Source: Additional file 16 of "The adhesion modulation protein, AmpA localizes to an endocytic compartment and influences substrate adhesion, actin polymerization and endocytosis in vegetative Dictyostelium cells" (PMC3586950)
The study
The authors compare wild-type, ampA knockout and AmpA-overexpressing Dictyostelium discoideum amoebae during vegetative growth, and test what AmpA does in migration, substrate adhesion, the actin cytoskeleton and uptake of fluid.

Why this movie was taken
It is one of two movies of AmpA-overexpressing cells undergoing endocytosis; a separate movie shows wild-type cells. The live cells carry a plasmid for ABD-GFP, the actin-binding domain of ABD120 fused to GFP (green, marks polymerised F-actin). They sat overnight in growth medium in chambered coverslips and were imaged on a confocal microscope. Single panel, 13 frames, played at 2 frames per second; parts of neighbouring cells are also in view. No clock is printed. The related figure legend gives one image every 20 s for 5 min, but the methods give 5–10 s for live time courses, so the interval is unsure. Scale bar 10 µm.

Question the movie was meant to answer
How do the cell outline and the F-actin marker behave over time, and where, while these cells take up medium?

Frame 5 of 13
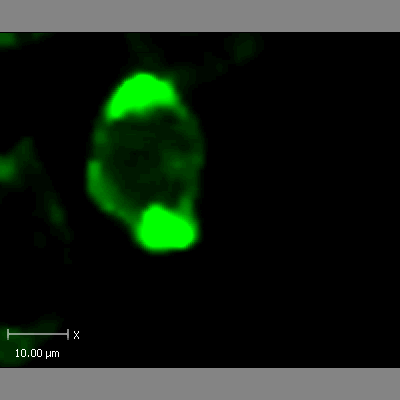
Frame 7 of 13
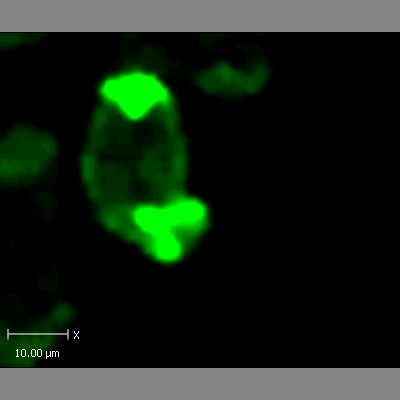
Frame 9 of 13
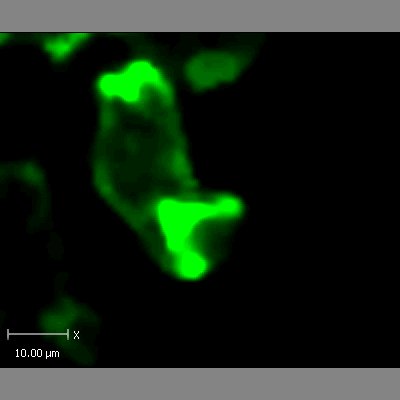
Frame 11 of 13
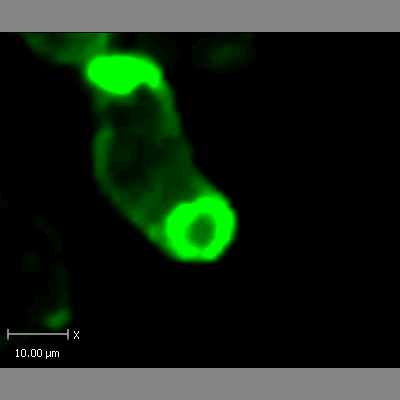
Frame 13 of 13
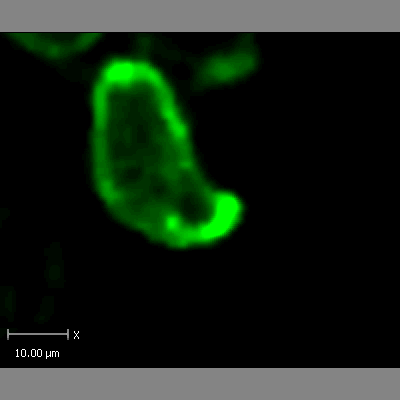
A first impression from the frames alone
The oldest side of the ring is lost first and the newest persists, so the actin curve flips from facing medium to facing cytoplasm. Seen: in frames 8-9 the dense base lies on the cytoplasmic side and the structure opens outward. In frame 10 F-actin joins the arms across the outer side. In frames 12-13 the cytoplasmic side is missing and the outer side remains as a crescent facing inward. In frame 11 a thin seam lies at the outer margin, yet the ring then opens on the opposite side. Inference: a cup that simply reopened where it had just joined should break at the outer side, so this order favours base-first coat loss with actin kept at the closure site. A focal shift or a new ruffle could look the same. A spatial order of actin loss around one cup is more specific than general coat shedding.

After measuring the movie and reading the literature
Ring of actin becomes cap; wall order unresolved
In one cell an actin-lined drinking cup closed into a ring and then became an inward-facing cap, but the movie cannot show which wall of the ring was lost or whether fluid was taken in.

Dictyostelium drinks with actin-lined cups that close into vesicles. The first reader proposed that one ring lost its oldest, inner wall first and kept its newest, outer wall. The tests that could prove this come first: trapped dextran, other focal planes and photobleaching are not available, and the two that could be run did not support it firmly.

The first was wall identity. The cell body stays still between frames 11 and 12 while the tip retracts 10-15 px. Aligned to the tip, the crescent sits on the old outer wall (939 against 99 px). In fixed coordinates it sits on the old inner wall (841 against 220 px) and lumen (603 px). In frame 12 the choice of reference decides the answer, in nearly every setting. In frame 13 the fixed-coordinate result is split, 5 settings to 4.

The second was repetition: 0 of 2 other movies. The single candidate, in Additional file 17, overlaps only the old base in fixed coordinates (1951 against 0 px). Wild type gives no readable order.

What is seen, in one event in one cell, is the shape change: a cup open to the medium, a ring, then an inward-facing crescent, with fitted circle centres switching sides. A convex tip makes any actin cap face inward, so the flip alone says little. Clipped pixels and the shallow seam limit finer claims.

A new hole as dark as the medium appears behind the crescent in frame 12, the only such hole in this cell. It suggests an internalised vesicle with little actin. Against this, it lasts one frame, the frame-13 pocket is less dark, and near-zero holes occur elsewhere in Additional file 17 and often in wild type. I put closure with a retained cap at about 0.5, partial retraction at 0.25, focal change at 0.15 and new actin with an unrelated vacuole at 0.1. The mechanism is untested.

The source paper prints this sequence in Additional file 14A and says overexpressing cups partially retract and reuse the same actin nucleus. It does not discuss order around the ring. Known work covers the kind: Dictyostelium vesicles shed actin fast, membranes delaminate, and basal closure leaves an active domain; in macrophages base actin clears first and remains at the scission site. Only the angular order in Dictyostelium would be new, and this movie does not establish it.

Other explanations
1) Cup partly retracted or reopened and its base actin became the cap, about 0.25. For: lab-frame overlap in frame 12 (8 of 9 settings), the S17 candidate, tip retraction, and the authors' own reading of partial retraction with reuse of the same actin nucleus. Against: tip-aligned overlap (9 of 9 settings) and the frame-12 hole.
2) Local z change: the ring is an oblique cut through a bowl and frames 12-13 cut another level, about 0.15. For: one section; lumen reads 111-116; the hole lasts one frame. Against: steady cortex, body shift <0.5 px.
3) New tip ruffle or actin replacing the ring, with an unrelated vacuole entering the plane, about 0.1. For: half-maximal actin recovery within 4 s in Dictyostelium waves, so at 20 s sampling 'oldest' and 'newest' name places, not filaments. Against: crescent overlaps ring positions in either frame.
4) Reopening at the frame-11 seam: unlikely; shallow dip in clipped data.

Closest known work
PMC4634337 (opened), nearest in pattern: in macrophages eating 8.3 um particles, F-actin leaves the cup base as arms advance, and after sealing is seen only at the site of scission. Differs: mammal, particle.
PMC7614961 (opened), nearest in organism: Dictyostelium cups close at lip or base; vesicles rapidly lose F-actin; membrane delaminates from the scaffold; after basal closure the residual domain yields more macropinosomes. Differs: not AmpA overexpressers; no inner/outer order of loss in passages read.
PMC7616836 (opened): review of that model. PMC3022777 (opened): actin and coronin at Dictyostelium phagocytic cups. PMC2851664 (opened): rapid actin turnover in waves. PMC3586950 (source, opened): actin kept at the cup site. PMC8590015: search result only.
LEFT AS NEW: at most the angular order of actin loss around a Dictyostelium cup, which this movie does not establish.

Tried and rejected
Wall identity by overlap in two reference frames, three thresholds, three axes: no stable answer. Whole-cell drift rejected. Seam rejected as evidence: shallow and beside clipping. Repeat in S17 and control in S15: none clear; S17 lab-frame result against. Hole specificity, added on review: the detector finds the frame-12 hole and no other zero-level interior hole in this cell, but finds near-zero holes in S17 and many in S15, and no medium-dark hole in frame 13. Upper pole: no readable ring. Two scripts failed and were replaced by a check: a check printed nothing, a check segmented the grey letterbox. Sizes in micrometres are uncertain because the bar was read by eye.

